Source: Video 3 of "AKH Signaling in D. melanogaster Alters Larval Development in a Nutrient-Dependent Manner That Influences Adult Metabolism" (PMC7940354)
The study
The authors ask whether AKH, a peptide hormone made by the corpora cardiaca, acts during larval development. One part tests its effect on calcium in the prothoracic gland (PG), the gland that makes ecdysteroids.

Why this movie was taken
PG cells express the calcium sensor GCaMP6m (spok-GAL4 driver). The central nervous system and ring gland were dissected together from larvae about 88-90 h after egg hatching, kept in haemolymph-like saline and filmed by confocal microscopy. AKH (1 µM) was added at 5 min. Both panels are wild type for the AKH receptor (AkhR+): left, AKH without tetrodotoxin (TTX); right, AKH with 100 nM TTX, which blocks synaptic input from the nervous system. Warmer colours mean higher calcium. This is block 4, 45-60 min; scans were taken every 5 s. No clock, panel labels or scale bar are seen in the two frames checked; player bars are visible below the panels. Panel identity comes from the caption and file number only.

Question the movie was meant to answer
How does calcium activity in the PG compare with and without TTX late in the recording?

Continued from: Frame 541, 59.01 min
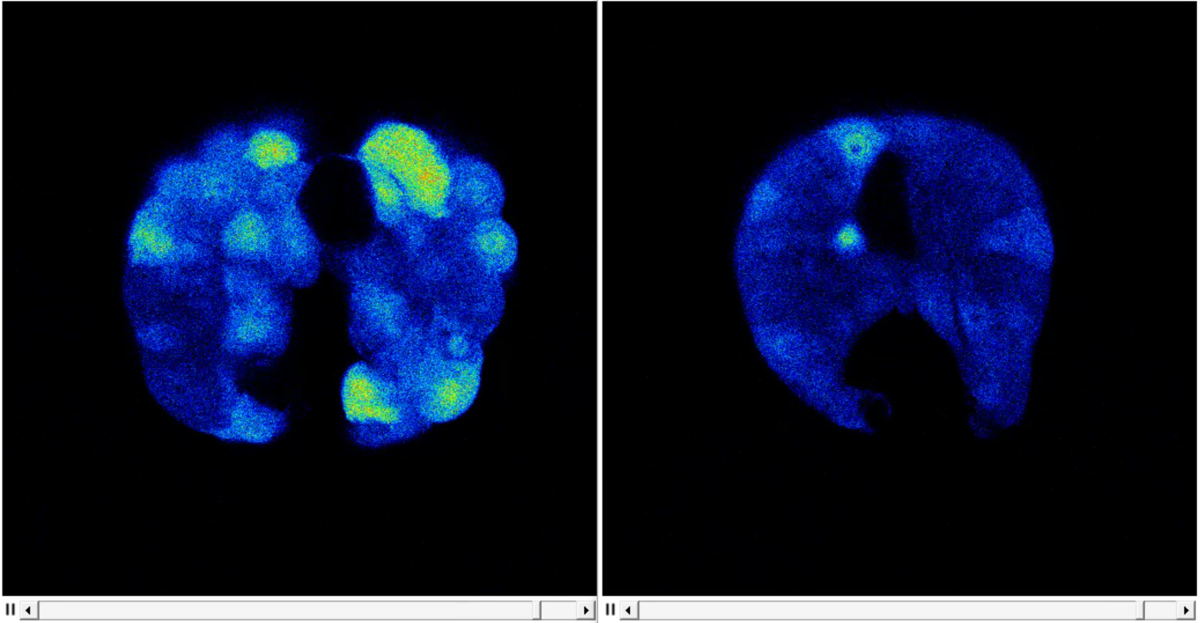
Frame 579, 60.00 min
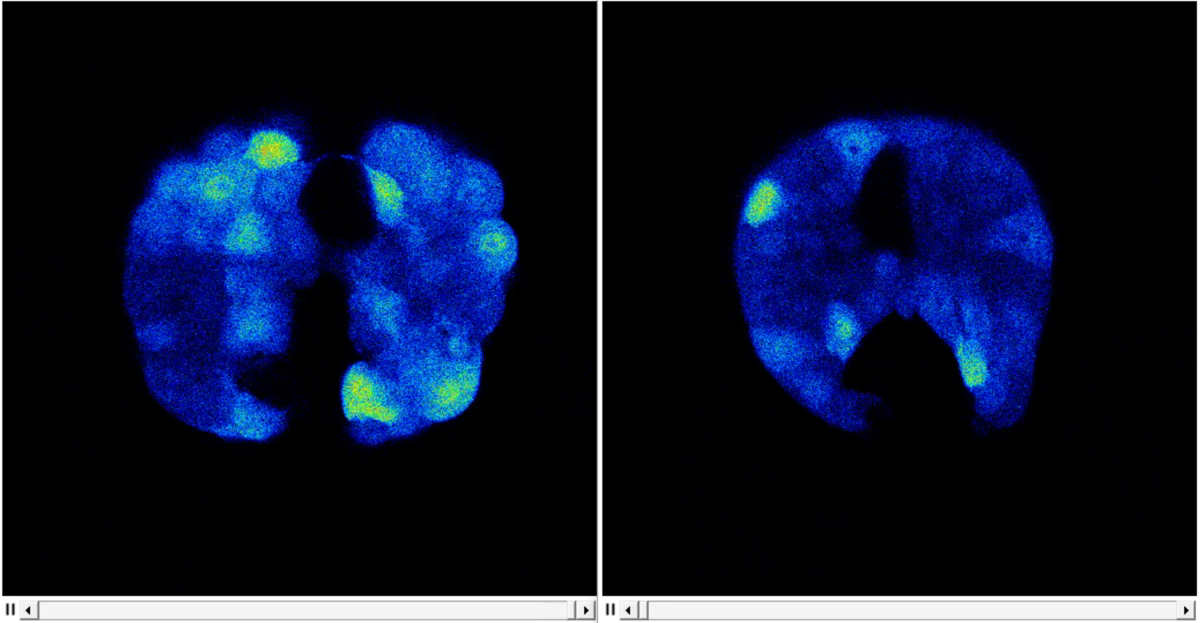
With TTX, PG cells are still firing in the last minute, so late activity does not require sodium spikes. The small gap cell clears its calcium within about 30 s and the ringed upper cell slowly declines, while an upper lateral cell climbs gradually over about 50 s, far from the gap cell. This lateral cell has risen every 2-3 min throughout the block, so its own rhythm probably drives this rise. Faint lateral tissue near the lobe tip also begins to rise. I do not count the final sudden rise of two cells beside the gap: this panel's player bar has jumped to its start and the pattern matches the 45-min opening.

Without TTX, the large upper cell loses most of its calcium over about 40 s while the cell beside it at the gap stays raised, so "oscillates around a raised level" was only temporary. The opposite lateral cell clears too, and an upper ringed cell rises modestly. Other plateaus persist. Similar plateaus occur in this gland before AKH (Supplementary Video 1) and in an AkhR1 mutant gland at this late stage (Video 2), so they are probably not the AKH response. TTX may remove a neuronal contribution to them, but differences between single glands could look alike.

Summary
Prothoracic gland (PG) cells make ecdysteroids and release them by vesicle exocytosis (PMC8103234); GCaMP6m reports their calcium, not the hormone. Forty to 55 min after AKH, both glands remain active. With TTX, most cells sit near baseline and fire transients, often lasting tens of seconds, and many cells fire repeatedly: one upper lateral cell rises every 2-3 min, its neighbour about every 3 min, and a lower lateral cell about every 4.5 min. Some firings pass between neighbours in a repeatable order: a small midline patch leads its larger neighbour by about 17-20 s all four times it fires, once only weakly, and a small far-tip cell leads the adjoining tip tissue every time. Other sequences, such as the upper lateral pair, do not keep a fixed order. Distant cells also start separately. Without TTX, several cells, including a lobe-tip cell, a ringed lateral cell and one beside the gap, stay raised throughout. Others add transients: another ringed lateral cell, already falling at 45 min, refires at about 48.1, 52.1, 55.2 and 58.6 min, and two cells in opposite lobes rise together several times after 56 min.

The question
Late calcium activity is present in both glands, so it does not require TTX-sensitive action potentials. With TTX, it is transients over a quiet background (49.83, 53.77 and 56.31 min); at a given moment about 14% of the gland is away from its own slow baseline, against about 5% without TTX, where plateaus persist in the same cells. These are rough values from display colours, from one gland and one optical section per condition. This block has no pre-AKH baseline or mutant, but the paper's other movies help. The no-TTX gland is the AkhR+ gland of Supplementary Video 2; in Video 1 that gland holds similar plateaus before AKH but shows almost no transients. The AkhR1 mutant in Video 2 also holds plateaus, yet shows one obvious transient cell and under 1% activity. The transients, not the plateaus, are therefore the likely AKH-receptor response, and they survive TTX. That supports AKH acting on the PG without neuronal firing, though a TTX gland without AKH, or lacking AkhR, is not shown. The TTX panel restarts at the end, so its 60.00 min frame repeats the opening and is not evidence.

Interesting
First, some PG cells under TTX recruit neighbours after delays of roughly 5-25 s, perhaps by IP3 or calcium crossing gap junctions. I am fairly sure for the midline and tip pairs, where the order repeats, and less sure for sequences seen once, because rhythmic neighbours can fire in turn by chance. In cultured larval fat body, AKH-evoked local calcium waves need AkhR and are scattered by Innexin 2 knockdown (PMC11696257), which makes the route plausible here. Innexin knockdown in the PG, dye coupling, or uncaging IP3 in one cell would test it.

Second, single cells behave as slow oscillators with individual intervals of about 2-5 min, in both glands, so the rhythm is probably intrinsic, from store release and refilling. My confidence is moderate, since each cell completes few cycles. Longer recordings, AKH dose changes, IP3-receptor knockdown and laser ablation of a starter cell would test it.

Third, neurons may still shape the pattern: without TTX, two cells in opposite lobes rise together near 56.4, 57.2, 58.0 and, weakly, 58.7 min. The link was noticed after the fact in one gland, so my confidence is low. Adding and washing out TTX on the same gland, silencing PG-projecting neurons, and measuring ecdysteroid release would show whether neurons synchronise PG cells and affect hormone output.

